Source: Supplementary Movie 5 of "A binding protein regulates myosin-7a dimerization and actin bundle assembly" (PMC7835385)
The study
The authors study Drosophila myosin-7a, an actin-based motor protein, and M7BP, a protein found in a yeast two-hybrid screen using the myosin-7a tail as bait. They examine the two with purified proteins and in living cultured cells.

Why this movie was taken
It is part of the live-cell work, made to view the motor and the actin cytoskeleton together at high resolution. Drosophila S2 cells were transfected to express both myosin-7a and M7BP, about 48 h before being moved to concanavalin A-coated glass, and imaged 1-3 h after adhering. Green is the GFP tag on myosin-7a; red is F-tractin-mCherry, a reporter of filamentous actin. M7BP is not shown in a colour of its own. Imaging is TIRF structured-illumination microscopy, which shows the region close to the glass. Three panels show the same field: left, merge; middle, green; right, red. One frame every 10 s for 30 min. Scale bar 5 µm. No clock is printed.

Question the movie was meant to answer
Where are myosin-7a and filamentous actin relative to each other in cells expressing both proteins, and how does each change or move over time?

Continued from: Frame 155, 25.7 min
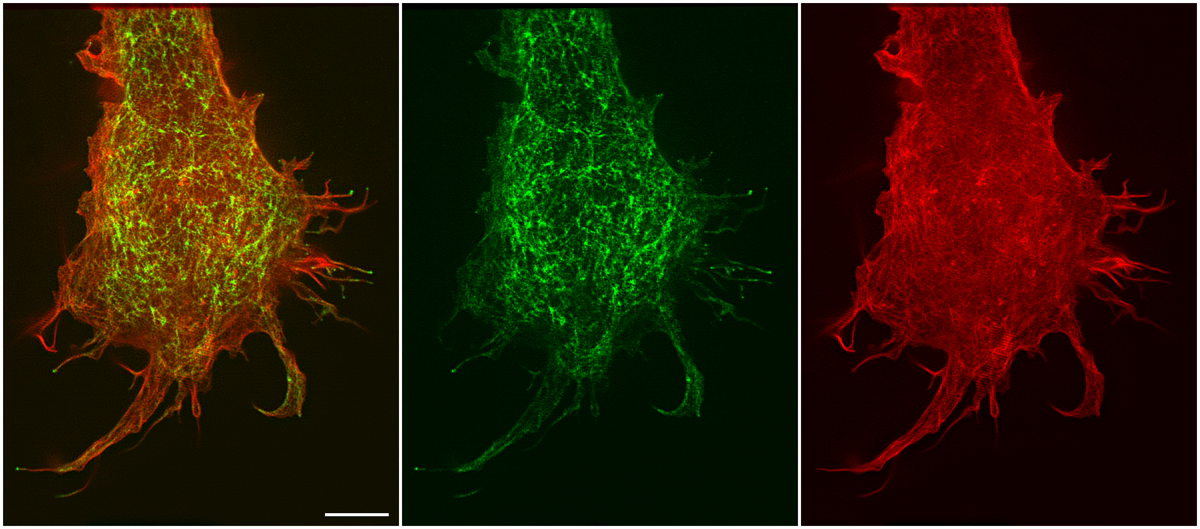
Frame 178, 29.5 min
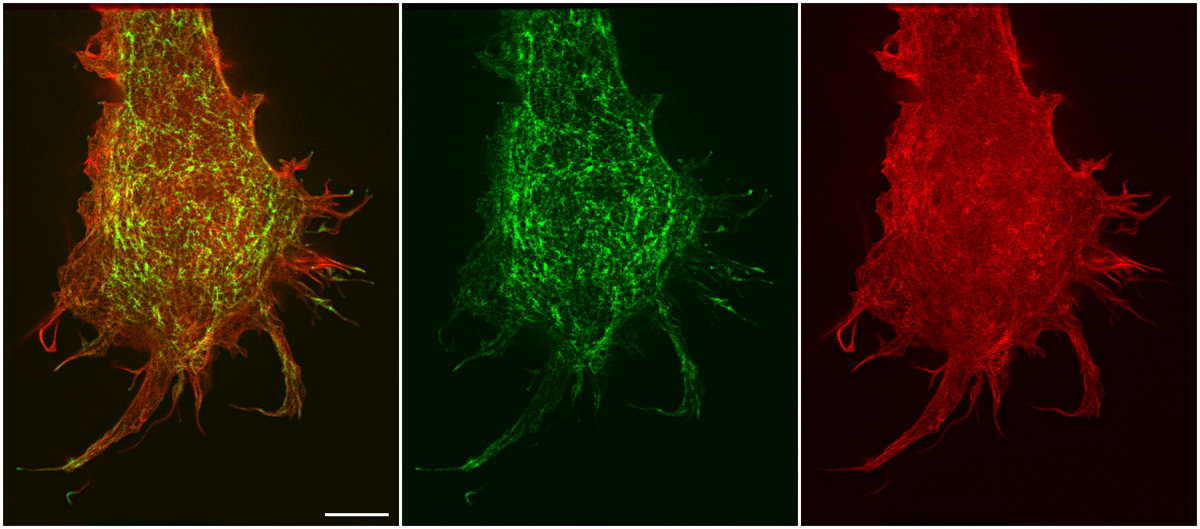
The curled protrusion is extending a slender arm from its foot toward the trunk, and this arm briefly gains a myosin-7a cap. Its visible end advances by about 1.5 µm from 25.7 to 28.2 min, giving an arm 2–3 µm long. The motor is almost absent from the tip until about 27.3 min, flares into a bright cap at 27.7–28.2 min, and fades by 29.3 min although the arm is still extended. The cap thus arrives late in the extension and leaves without collapse of the bundle; outward delivery and release are likely, but the tip touching and leaving the TIRF field could contribute.

The trunk's side branch bends sharply near its end at 27.2 min and regains motor signal there, forming a small hook by 27.7 min; its abrupt return suggests settling back toward the glass. The hairpin at the lower web opens into a straight finger. Myosin-7a also gathers at the trunk's bend and in patches along lower right-hand shafts, so filopodial motors are not confined to tips.

In the body, the motor pattern keeps its existing layout, with denser threads along the flanks than at the centre, and this contrast does not change over the interval. The left streaks roughly follow longitudinal F-actin fibres, which supports binding to filaments. The upper central F-actin cluster weakens slowly, while the area toward the right stays enriched and its motor density rises slightly. No directed run can be resolved.

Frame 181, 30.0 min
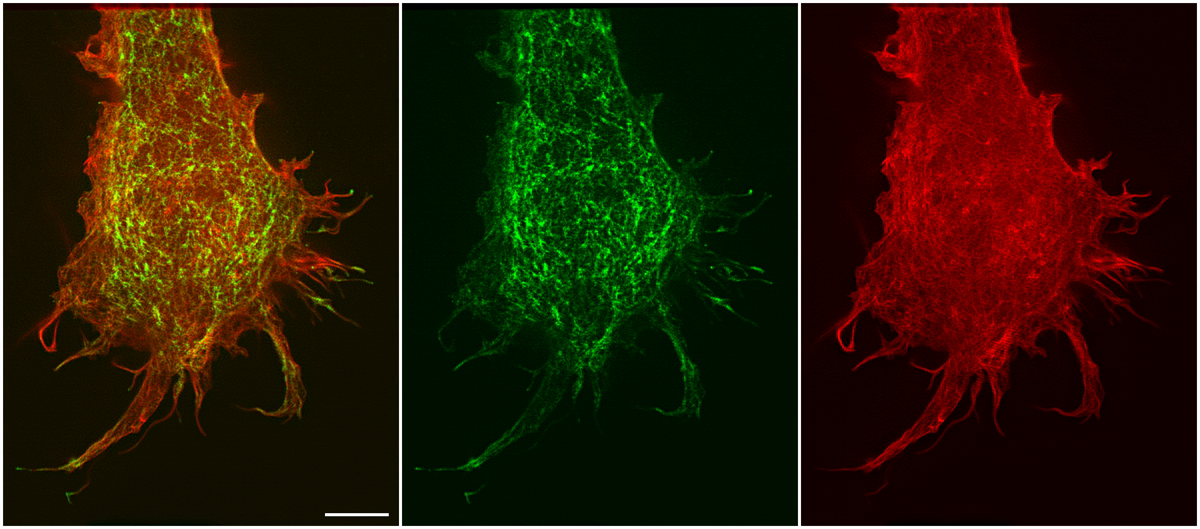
The cell keeps its motor layout through the last 30 s. The fine myosin-7a pattern stays about 0.9 correlated with itself over this time, so most threads are still recognisable, including the left-flank streaks, the arc inside the right margin and a bright node in the thread crossing the upper body, while finer branches between them change. Motor assemblies therefore probably last minutes rather than seconds, and the wider pattern lasts longer through exchange of its parts. F-actin puncta near the centre and right also persist.

The outer part of the slender arm from the curled protrusion's foot dims and its clear end recedes by under 1 µm, through retraction or lifting, and its tip now lacks a cap. A small new spur appears on the foot's underside. At the trunk, the side branch's hooked end opens into an angled shape and keeps some myosin-7a.

Several right-hand filopodia end with caps or shaft patches. Overall, the motor follows actin filaments in fine detail but loads them unevenly, and the movie does not resolve walking or isolate M7BP's contribution.

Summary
This adherent S2 cell keeps its overall form for 30 min while rebuilding its cortical actin and the myosin-7a bound to it. Myosin-7a forms branching threads that lie preferentially on the strands of a finer F-actin mesh. Both patterns turn over on a scale of minutes: the motor pattern retains about 0.95 of its correlation over 10 s and 0.56 over 2 min. The motor becomes denser along the left flank than at the centre within about 10 min, then holds that layout.

Bright F-actin puncta come and go from the start, and larger actin patches form at 23.7–25.7 min. At the margin, flexible bundles grow, bend, fold back and lift: the looped protrusion curls nearly shut by 6.5 min and becomes a tapered foot, a filopodium beside the trunk lengthens by 10.8 min and then folds into a hairpin, and an upper right filopodium doubles back to the cell margin by 14.5 min. Myosin-7a caps some tips, condenses in the foot by 18.0 min and disperses by 21.8 min. No walking is resolved.

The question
The movie answers this in part. In the body, motor and F-actin share fine structure: their patterns correlate at about 0.45–0.5 throughout, against about zero when one image is displaced, and they change together. The motor matches actin from the preceding 10–60 s better than actin in the following 10–60 s, so filaments seem to form first and load motor afterwards. Across the whole cell, motor does not follow actin density: the margins start motor-poor, although the difference shrinks as F-actin signal shifts from protrusions to the ventral cortex. Myosin-7a also caps some filopodia and dots their shafts (0.0, 21.8, 30.0 min), and caps appear and vanish while actin cores remain. Some fading is tips leaving the TIRF field. M7BP is unlabelled here and no cell without it is shown. In the paper's other movies, labelled M7BP overlaps myosin-7a closely in such threads and tips, and purified motor coats filaments strongly only when M7BP is present. The paper's movie legend describes this cell as motor–M7BP complexes driving actin bundling and filopodia extension; the movie shows bundles and extension, but not that the motor causes them.

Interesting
First, motor loading appears to trail actin. In *Dictyostelium*, recruitment of a filopodial myosin-7 needs VASP-dependent actin polymerization (PMC8352590), so fresh filaments might likewise recruit or activate the fly motor. The lag is consistent in four of five regions and weak in the fifth; its cause is not shown. Faster two-colour imaging, acute actin inhibitors and a motor-dead myosin-7a would test it.

Second, caps can follow growth. A side branch at the trunk's bend grows to about 4 µm by 5.0 min with little motor at its tip, and gains a clear cap only at 15–16 min; the foot's slender arm gains one late in its extension, at 27.7 min. Confidence is moderate, because F-actin at the branch's end was often sharp while uncapped, but weak caps could be missed. Myosin-7a depletion with lattice light-sheet imaging would show whether growth needs the motor.

Third, motors condensed in the curled foot and then dispersed. Total motor signal changed little during condensation while foot F-actin fell by about a fifth, so scaffold compaction is a good candidate; dispersal was a real loss from the TIRF field, continuing after F-actin had stabilised. Reversible clustering through M7BP remains possible. Photoactivation and M7BP-binding mutants could separate these.

